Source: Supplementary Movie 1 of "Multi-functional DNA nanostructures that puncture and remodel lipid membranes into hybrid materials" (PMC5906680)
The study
The authors use single-molecule fluorescence microscopy to ask how synthetic DNA nanopores (six bundled DNA duplexes, about 9 nm high and 5 nm wide) interact with lipid membranes. The system is cell-free: an artificial DOPC bilayer resting on a PEG polymer cushion on glass.

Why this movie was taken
It compares nanopores that differ in their number of cholesterol anchors. Left panel, NP-0C (none); centre, NP-1C (one); right, NP-3C (three). Each pore carries one Alexa Fluor 647 dye, the only signal shown (white on black); the lipid itself is not labelled. Separate membranes were incubated with 5 pM of each nanopore and imaged immediately by TIRF microscopy, which detects fluorescence close to the glass surface, at 53 frames per second. A single pore is far below the resolution limit, so it would appear as a blurred spot. The printed clock runs from 0 to 9 s. Scale bar 2 µm. Whether the three panels share the same contrast setting is not stated.

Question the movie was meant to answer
Does the number of cholesterol anchors affect whether nanopores are seen at the membrane, and how do any detected spots behave over time?

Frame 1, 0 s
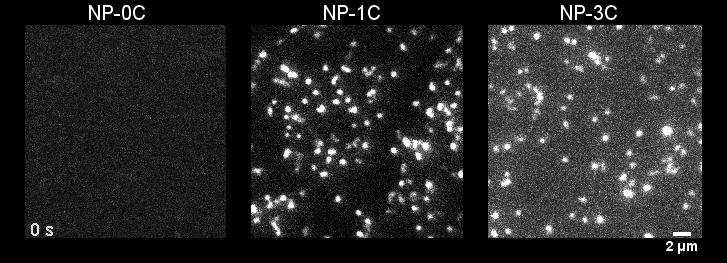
This is a cell-free system: a fluid DOPC bilayer on a PEG cushion, which keeps the lipid and anything crossing it from sticking to the glass. Each nanopore is a bundle of highly charged, hydrophilic DNA duplexes, with no affinity of its own for a bilayer's oily core. Cholesterol supplies that affinity by burying itself among the lipid tails. The experiment varies the number of these anchors and asks whether pores are held at the membrane, and how they then behave.

At the start, NP-0C shows no resolvable spots, as expected if unanchored pores remain in solution, where they would diffuse through the thin TIRF layer too fast to form a spot. NP-1C and NP-3C are already at the surface as many discrete spots, so a single cholesterol appears sufficient for capture. NP-1C looks more crowded here, but one field cannot rank affinities, and NP-3C's brighter background may be only a contrast setting.

Some NP-1C pores form compact spots, while others are faint, smeared patches. The smears probably come from pores moving during the exposure, though overlapping neighbours could look similar. Later frames must test mobility; dye signal alone cannot distinguish a tethered pore from one spanning the bilayer.

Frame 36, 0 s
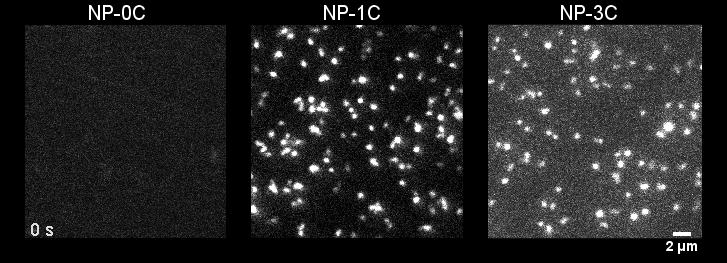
Most anchored pores are moving laterally in the fluid bilayer: over well under a second, most NP-1C and NP-3C spots rearrange while remaining similarly abundant. Their typical shift is about 0.3 µm per frame, roughly 2 µm²/s in both panels, which fits pores sliding with the lipid and explains the diffuse patches. Detachment and rebinding could also rearrange them, but 5 pM solution probably supplies too few pores to replace so many this quickly, so the anchors appear to hold the pores while letting them slide.

Mobility is uneven. Eight NP-3C spots, about one in ten, stay exactly in place from the start, against two of some 125 in NP-1C, one small and one bright at the panel edge. These are probably pores held by something besides the anchor. One bright NP-3C spot instead wanders within about a micrometre, perhaps several pores clustered together or one dragging on the cushion.

NP-0C is not entirely blank: faint smears and an occasional brighter blob flicker up and disappear. They are probably unanchored pores briefly visiting the surface without being captured.

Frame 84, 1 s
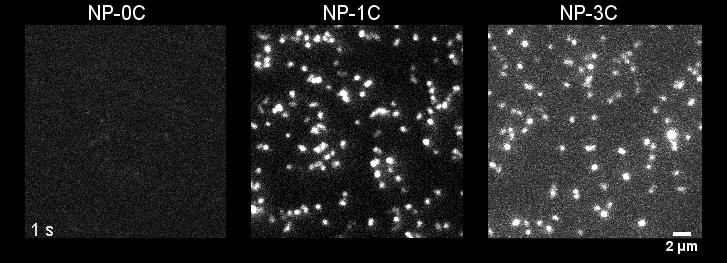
The anchored pores keep diffusing through the bilayer without visibly accumulating or disappearing: after about a second, NP-1C and NP-3C have nearly new arrangements but similar abundance. Capture and loss therefore either balance or are both slow, and dye bleaching has not noticeably thinned either population. In NP-1C, pores gather into tight groups and elongated patches that soon rearrange, so most are probably chance encounters; charge repulsion between DNA bundles may discourage lasting contact, though salt would screen it. Pores this mobile and crowded cannot be followed individually here.

The bright NP-3C spot is an exception, remaining bright and within roughly a micrometre of its starting place while its neighbours reshuffle. That persistence fits a slow cluster carrying many cholesterols, or one held up by a cushion or membrane defect.

In NP-0C, a faint streak about 2 µm long came and went within a fraction of a second, supporting fleeting, unanchored visits rather than capture.

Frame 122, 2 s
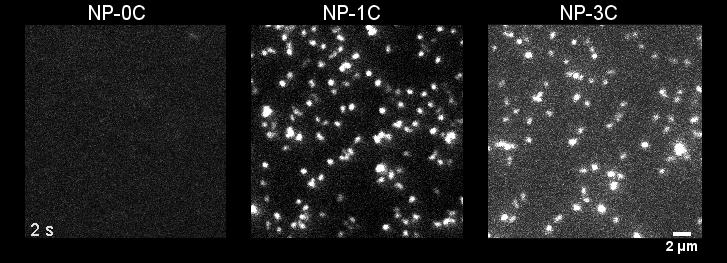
The anchored pores stay at the bilayer and most keep mixing. NP-1C and NP-3C reshuffle again with similar abundance, so neither capture nor loss visibly dominates. In NP-1C, a knot of several pores gathers and disperses within a few tenths of a second, supporting chance crowding rather than binding.

The bright NP-3C spot has now left its starting neighbourhood, shifting about 1.8 µm in this interval. Its frame-to-frame motion, about 0.5 µm²/s, is roughly a quarter of that of ordinary pores and no faster than before, so the long shift is a run of slow diffusion in one direction. It remains bright throughout, which weakens a fixed membrane or cushion defect and favours a mobile cluster, possibly held together by cholesterols sticking to each other, though brightness alone cannot count pores.

In NP-0C, several faint arcs appear together and are gone within about a tenth of a second. A freely diffusing pore should leave a thin TIRF layer in under a millisecond, so these traces may be brief, loose contacts with the surface. NP-0C visitors that can be followed shift about 1 µm per frame, far more than anchored pores, so they are not sliding in the bilayer in the same way.

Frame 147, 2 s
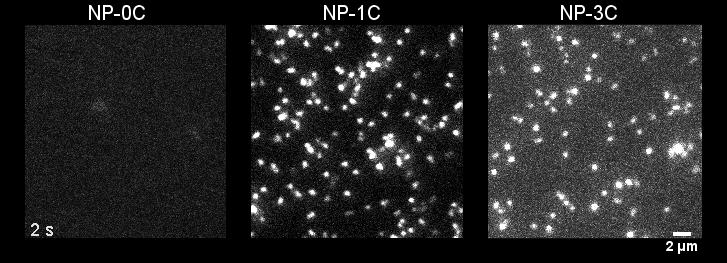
The anchored pores remain at the bilayer and keep mixing over this roughly half-second, with abundance steady in both NP-1C and NP-3C. The bright NP-3C spot ends only about 0.2 µm from where it began this interval and strays no more than 0.6 µm, but it has not stopped: it still jitters from frame to frame at about 0.3-0.4 µm²/s, only slightly below its usual rate, whereas a truly held spot stays within a few hundredths of a micrometre. Its small excursion is therefore ordinary for a slow random walker, and no snag is needed. It also looks broader now, probably because other pores are passing beside it, although it could be gaining members.

NP-1C has a bright wanderer too. A spot near the panel centre stays among the brightest tenth of the NP-1C spots while moving about 1.7 µm. It is faster than the NP-3C object, at roughly 1.3 µm²/s over longer stretches, but it shows that bright, persistent objects do not require three anchors. Elsewhere a knot gathers and is already loosening into a string.

In NP-0C, faint patches again vanish within about a tenth of a second, with no capture.

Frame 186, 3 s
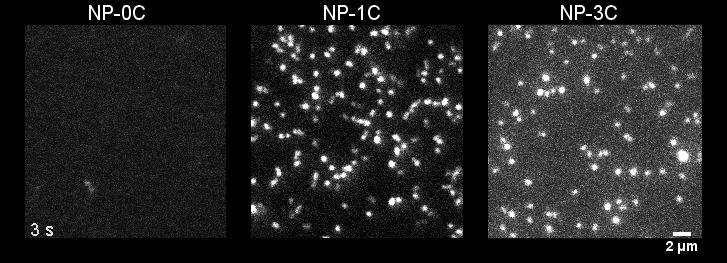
The bright NP-3C spot wanders up to about 1.7 µm from where this interval began, then turns partly back, ending about 1 µm away after roughly 0.7 s. Its motion, around 0.8 µm²/s here, is the quicker side of the same slow diffusion, so it is not pinned. It is now compact and well separated from the pores around it, so its earlier broadening probably came from passing pores and not from new members joining.

The bright NP-1C object near the panel centre also persists, moving within about 2.1 µm of its earlier place while surrounding pores reshuffle. It repeatedly forms the core of a knot: neighbours come and go around it, but it stays bright when they leave. Not every NP-1C knot is therefore wholly a chance encounter, although a pre-formed cluster and a few pores that happen to stay close cannot be separated by brightness. Other groups do loosen, including a tight NP-3C knot, and the pores now line up in short strings. Those about 3 µm long are probably several neighbouring pores, because membrane diffusion should carry one pore less than that in an exposure.

Overall abundance is steady in both anchored panels, and NP-0C still shows only fleeting, uncaptured visitors.

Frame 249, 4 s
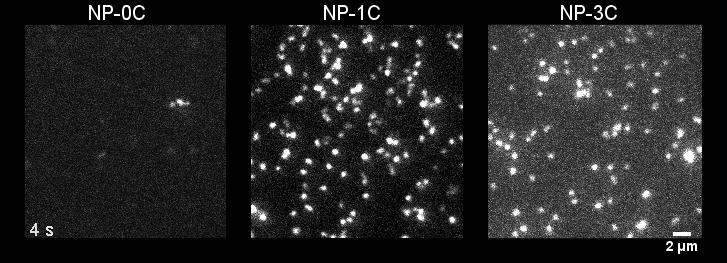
The anchored pores stay at the bilayer and keep mixing over this 1.2 s or so, with NP-1C and NP-3C remaining similarly abundant. In NP-1C, pores crowd into a loose mesh and disperse again within a few tenths of a second, still consistent with chance encounters.

The bright NP-3C spot stays within about 1 µm of its place at the start of this interval, so a slow cluster still fits. The bright NP-1C spot at the panel edge behaves differently: it is present in every frame, staying within about 0.1 µm while its neighbours change, so it is one held object and not a slow one. It is also among the brightest spots in its panel, which fits several pores caught together, such as an aggregate at a sticky defect. Such holding does not require three cholesterols.

NP-0C visitors are becoming easier to see. One stayed about 0.25 s, sometimes compact and sometimes drawn out, while travelling about 4 µm, so some contacts slow a pore enough to resolve it. A brighter, lumpy streak about 2.5 µm long has now appeared. It is probably one object hopping along the surface, though a small aggregate is possible.

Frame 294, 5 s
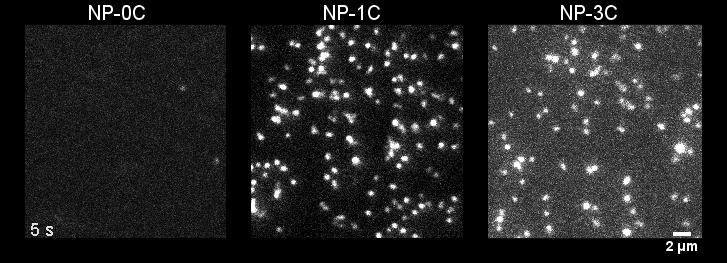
The unanchored pores still visit the surface without staying. The brighter NP-0C streak disappeared within about 0.15 s, so even that stronger contact was not capture, although its speed of loss cannot separate one pore from a small aggregate. Later visitors were again short-lived, and two faint compact spots are present now.

NP-1C and NP-3C pores keep mixing, with broadly similar abundance over this 0.8 s or so. In NP-1C, a loose crowd stays recognisable for about 0.3 s while its outline changes from a diagonal chain to a column with a side row. Chance still explains this if neighbouring pores need roughly that long to diffuse apart, so a lasting bond need not be involved.

The bright NP-3C spot moves about 1.3 µm from where it was, with turns on the way, staying bright: slow wandering, not firm pinning. The bright NP-1C edge spot has not moved at all, so it is held in place with one-anchor pores.

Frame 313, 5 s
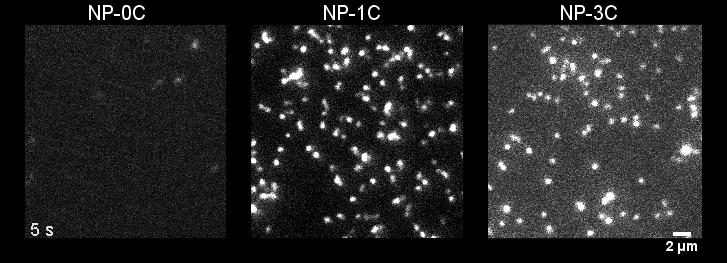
The held pores remain held while most others keep sliding. In NP-1C, the small compact spot stays within about 0.1 µm for nearly 0.4 s as its neighbours reshuffle, and in NP-3C all eight fixed spots, including one near the upper-left corner, are still where they began. Some pores probably reach the glass through gaps in the cushion, or catch on a membrane defect. The small NP-1C spot is slightly dimmer than a typical pore in its panel, so a cluster is not required, and holding is not specific to three anchors, although NP-3C has more of it in this field.

The bright NP-3C object drifts only about 0.8 µm, still slowly mobile. In NP-1C, an upper crowd loosens, reassembles and then gives way to a denser patch about 3 µm away within roughly 0.06 s. I cannot tell whether it moved as a group; different pores meeting by chance is simpler.

Overall abundance remains steady in both anchored panels. NP-0C visits are now about twice as frequent as in the first seconds, yet its two compact spots did not persist in place and none of the visitors is captured.

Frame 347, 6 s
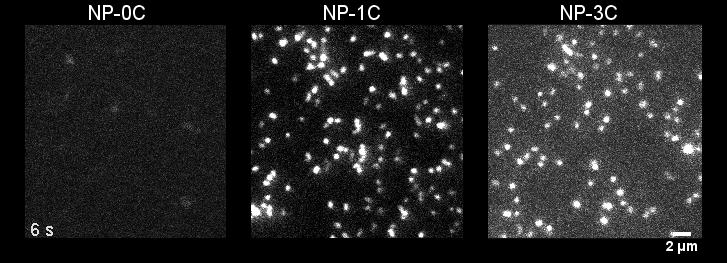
The contrast between sliding and held pores is now clearer. In NP-1C, one small compact spot stays within about 0.1 µm over this 0.6 s or so, while neighbouring pores reshuffle around it, and the NP-3C spot near the upper-left corner likewise stays put. Lateral diffusion would have carried them away, so something beyond the cholesterol anchor probably holds each, such as a cushion gap or membrane defect. With one dye per pore, an unremarkable brightness fits one or a few pores. Free dye or debris on the glass is possible, but NP-0C shows no fixed spot of comparable brightness, which favours pores that first reached the bilayer through cholesterol.

The bright NP-3C object strays only about 0.9 µm and ends close to where it began, but it keeps diffusing at about 0.4 µm²/s, so it has not halted. It sometimes elongates as other pores apparently pass beside it. NP-3C also keeps a crowded upper region although its individual spots change, and a lower NP-1C crowd lasts about 0.3 s while changing outline. Slow relaxation of local density could explain both without binding.

Overall abundance is steady in both anchored panels. A compact NP-0C visitor stays near one place for about 0.15 s before vanishing, again without capture.

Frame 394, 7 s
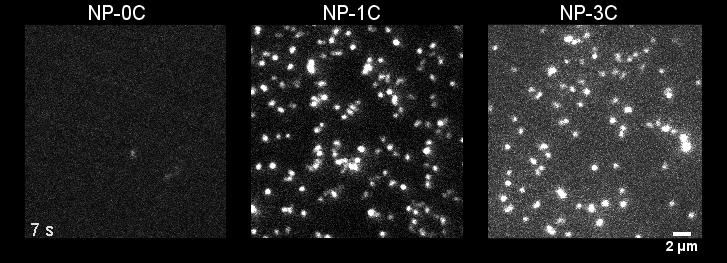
A sliding NP-1C pore has now come to rest. Soon after this interval began, a mobile spot in the lower part of NP-1C stopped, and it has since stayed within about 0.1 µm for nearly 0.8 s while others pass. Ordinary pores leave such a spot within a few frames, so it was probably caught by a local snag. This shows that a pore can be held after it has been sliding, which stuck dye or debris would not explain. The earlier compact NP-1C spot and NP-3C's upper-left spot also stay put throughout, and passing neighbours do not dislodge them.

The bright NP-3C object wanders only about 1 µm. It broadens as other pores come alongside, becomes compact again, and now looks elongated where a string of pores meets it. The earlier return to compactness argues against lasting recruitment; the present contact is too new to judge.

In NP-1C, two central knots loosen into separate spots within about 0.15 s, while other crowds form elsewhere, although a bright wandering object persists near the centre. Abundance is steady in both anchored panels. A group of NP-0C patches vanishes within about 0.15 s, and later compact visitors also fail to stay.

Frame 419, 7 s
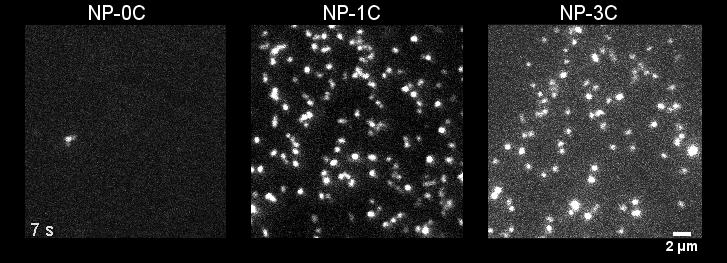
Two held pores are lost in this interval, in different panels. The NP-1C pore that had recently come to rest leaves its place after about 0.9 s, from one frame to the next, as a bright neighbour lies within a micrometre. It probably resumed sliding, though bleaching beside a passing pore would look the same. NP-3C's upper-left spot, fixed since the start, drops to background within about two frames and does not return. A sudden loss fits one dye bleaching, but release cannot be excluded. The other fixed NP-3C spots and the small compact NP-1C spot remain in place.

Most anchored pores keep sliding, and their contacts remain temporary. The string of NP-3C pores meeting the bright object disperses over about 0.3 s, leaving it compact again about 0.9 µm from where it was. This settles the contact left open last time: no lasting recruitment is evident, so the object seems to be a pre-formed, slow cluster. NP-1C's dense central crowd likewise opens into a loop and then scatters.

In NP-0C, a lumpy patch appears late, followed within about 0.1 s by a brighter compact one some 2.3 µm away. One object may be skipping along the surface, loosely held, but two separate visitors remain possible. Later frames must show whether it stays.

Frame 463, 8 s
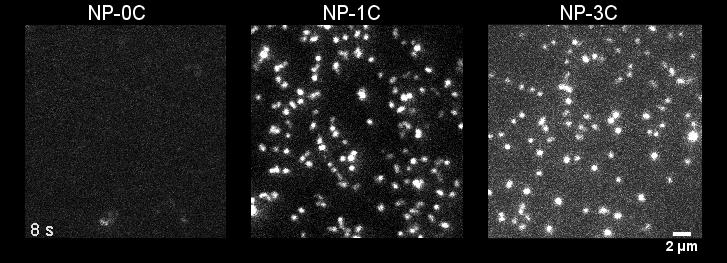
The unanchored pores again fail the capture test. The bright NP-0C spot left open last time is gone within about 0.15 s, so even a contact strong enough to resolve was brief. Visits nevertheless continue: faint smears come and go, and near the middle of the interval a spot about as bright as any before appears for only about three frames. Lumpy patches are present now.

NP-1C and NP-3C pores keep mixing, and after about 8 s neither population has visibly thinned, so bleaching and net detachment both remain slow. In NP-1C, pores line up in an arc and a long row that are broken up about 0.15 s later, as chance alignments of independently diffusing pores should be. Out of one such crowd in the upper part of the panel, another bright pore comes to rest and stays for the last half-second or so, first jittering over about 0.2 µm and then barely moving. A pore has now been seen to stop sliding at two separate places in NP-1C.

The bright NP-3C object drifts about 1.6 µm, mostly in one direction, and stays compact. Slow diffusion can look directed over such a short time, so active flow need not be invoked, but the travel again argues against firm pinning. The NP-1C edge spot is still held in place.

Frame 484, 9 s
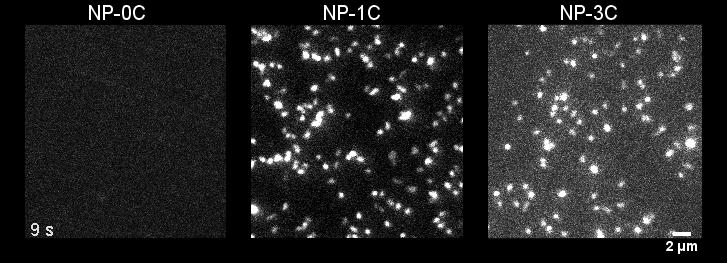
The contrast between anchored and unanchored pores holds to this point. NP-0C's lumpy patches vanish within about 0.06 s, later visitors are brief, and no NP-0C spot stands out now. NP-1C and NP-3C pores keep reshuffling at similar abundance, so one cholesterol is enough to hold a pore at the bilayer while letting it slide. Whether three bind more tightly cannot be judged here, since few losses could be seen.

Held pores also persist. The bright NP-1C pore that came to rest in the last interval stays within about 0.1 µm until a row of neighbours overlaps its position in the last frame, and the older, smaller fixed spot lower in the panel remains too. In NP-3C, a compact spot near the left edge is equally immobile, as it has been since the start; it is one of seven still in place after the upper-left one was lost. Local snags remain the likely cause. The bright NP-3C object moves less than about 1 µm and stays compact, as a slow cluster would.

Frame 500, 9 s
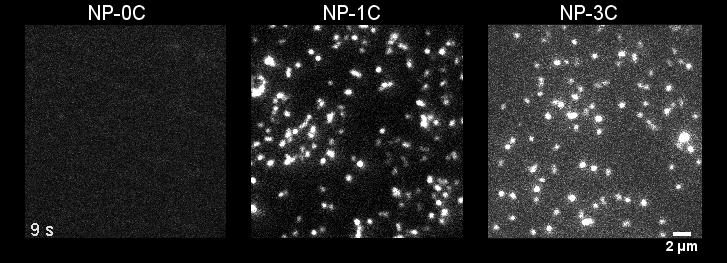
The recently halted NP-1C pore has outlasted the crowding. The row of neighbours that covered it breaks up and the compact spot is still within about 0.1 µm of its place, so passing pores neither carry it off nor release it. It has now been at rest for over a second, having arrived by sliding, so a local snag fits better than dye stuck from the start. The other anchored pores keep sliding at steady abundance.

A dense NP-1C knot stretches into a diagonal chain over about 0.2 s, then loosens. At the panel edge, pores gather around a bright object, and in the very last frame alone the group looks like a ring 1.5-2 µm across. A shape lasting one frame is most simply a chance arrangement or motion blur and gives no evidence of a membrane structure.

The bright NP-3C object moves only about 1 µm, but it is no longer compact: pores crowd around it and at least one abuts it at the end. Earlier contacts dispersed, so recruitment is not established.

In NP-0C, a visitor among the brightest of the movie recurs within about 1-2 µm for roughly 0.15 s, perhaps one loosely held pore, and then vanishes without capture.

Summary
Cholesterol anchors let hydrophilic DNA nanopores stay at a fluid DOPC bilayer by burying themselves among its lipid tails. NP-1C and NP-3C pores were already abundant at 0 s, so capture came before the recording. From then until 9 s their numbers stayed level, at about 130 and 85-90 detected spots per field, so net detachment and bleaching were both slow. Most pores slid laterally at roughly 2 µm²/s in both panels, and crowds, such as the NP-1C knots near 2 and 7 s, usually dispersed within a few tenths of a second.

Not every anchored object moved freely. Eight NP-3C spots were fixed from the first frame; one vanished abruptly near 7.7 s and seven lasted to the end. NP-1C had two fixed throughout. Two sliding NP-1C pores also came to rest, one for about 0.9 s from 6.6 s, the other from about 8.2 s to the end. A bright NP-3C object, probably a slow cluster, wandered at about 0.5 µm²/s over nearly 5 µm without ever truly halting, and a somewhat faster bright object wandered in NP-1C.

Unanchored NP-0C pores made frequent but brief, mostly faint visits, and none was captured.

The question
The movie answers this partly. It clearly separates anchored from unanchored pores: throughout, NP-1C and NP-3C show many lasting spots, while NP-0C shows only transient ones. One cholesterol therefore seems sufficient for retention. Other work agrees that DNA does not adhere to liquid-phase PC bilayers without a hydrophobic modification (PMC8154537).

Three anchors do not visibly slow the mobile pores compared with one, although that estimate is rough in the NP-1C crowd. NP-3C has a larger fixed fraction, about 9% against 2%, but with one field per design this is only suggestive. The movie does not show whether three anchors bind more strongly. The unlabelled lipid leaves membrane quality unchecked, contrast may differ, and the dye cannot distinguish surface tethering from insertion across the bilayer.

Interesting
1. Some anchored pores are held. Cushion gaps or membrane defects could snag them, or some may have changed how they sit in the bilayer. The two NP-1C pores that stopped after sliding, and the lack of comparable fixed spots in NP-0C, argue against stuck dye for all of them. A companion movie of NP-3C after 60 min shows nearly every spot fixed, so the few here could be early members of a growing population. I am confident they are held, but unsure why. Labelling the lipid, varying the PEG and testing which pores span the bilayer would help.

2. The bright NP-3C object is slow and persistent, and its contacts before the last one dispersed. Cholesterols may have joined several pores before imaging; the number and position of cholesterols govern aggregation of other DNA nanostructures (PMC6868430). I am moderately confident it is a cluster, but NP-1C's bright objects mean it is not clearly specific to three anchors. Counting bleaching steps and mixing two dye colours would test this.

3. NP-0C visitors usually last one or two frames and occasionally up to about 0.25 s, although a free pore should leave a thin TIRF layer in under a millisecond. Those that can be followed shift about 1 µm per frame, far more than anchored pores, so they seem to skip along the surface rather than slide in the bilayer. Weak contact with lipid or exposed glass, aggregation, or illumination reaching deeper than assumed could explain them. I am fairly confident they are real but unsure of the mechanism. Dwell times with changed salt, on bare glass and with free dye would test this.

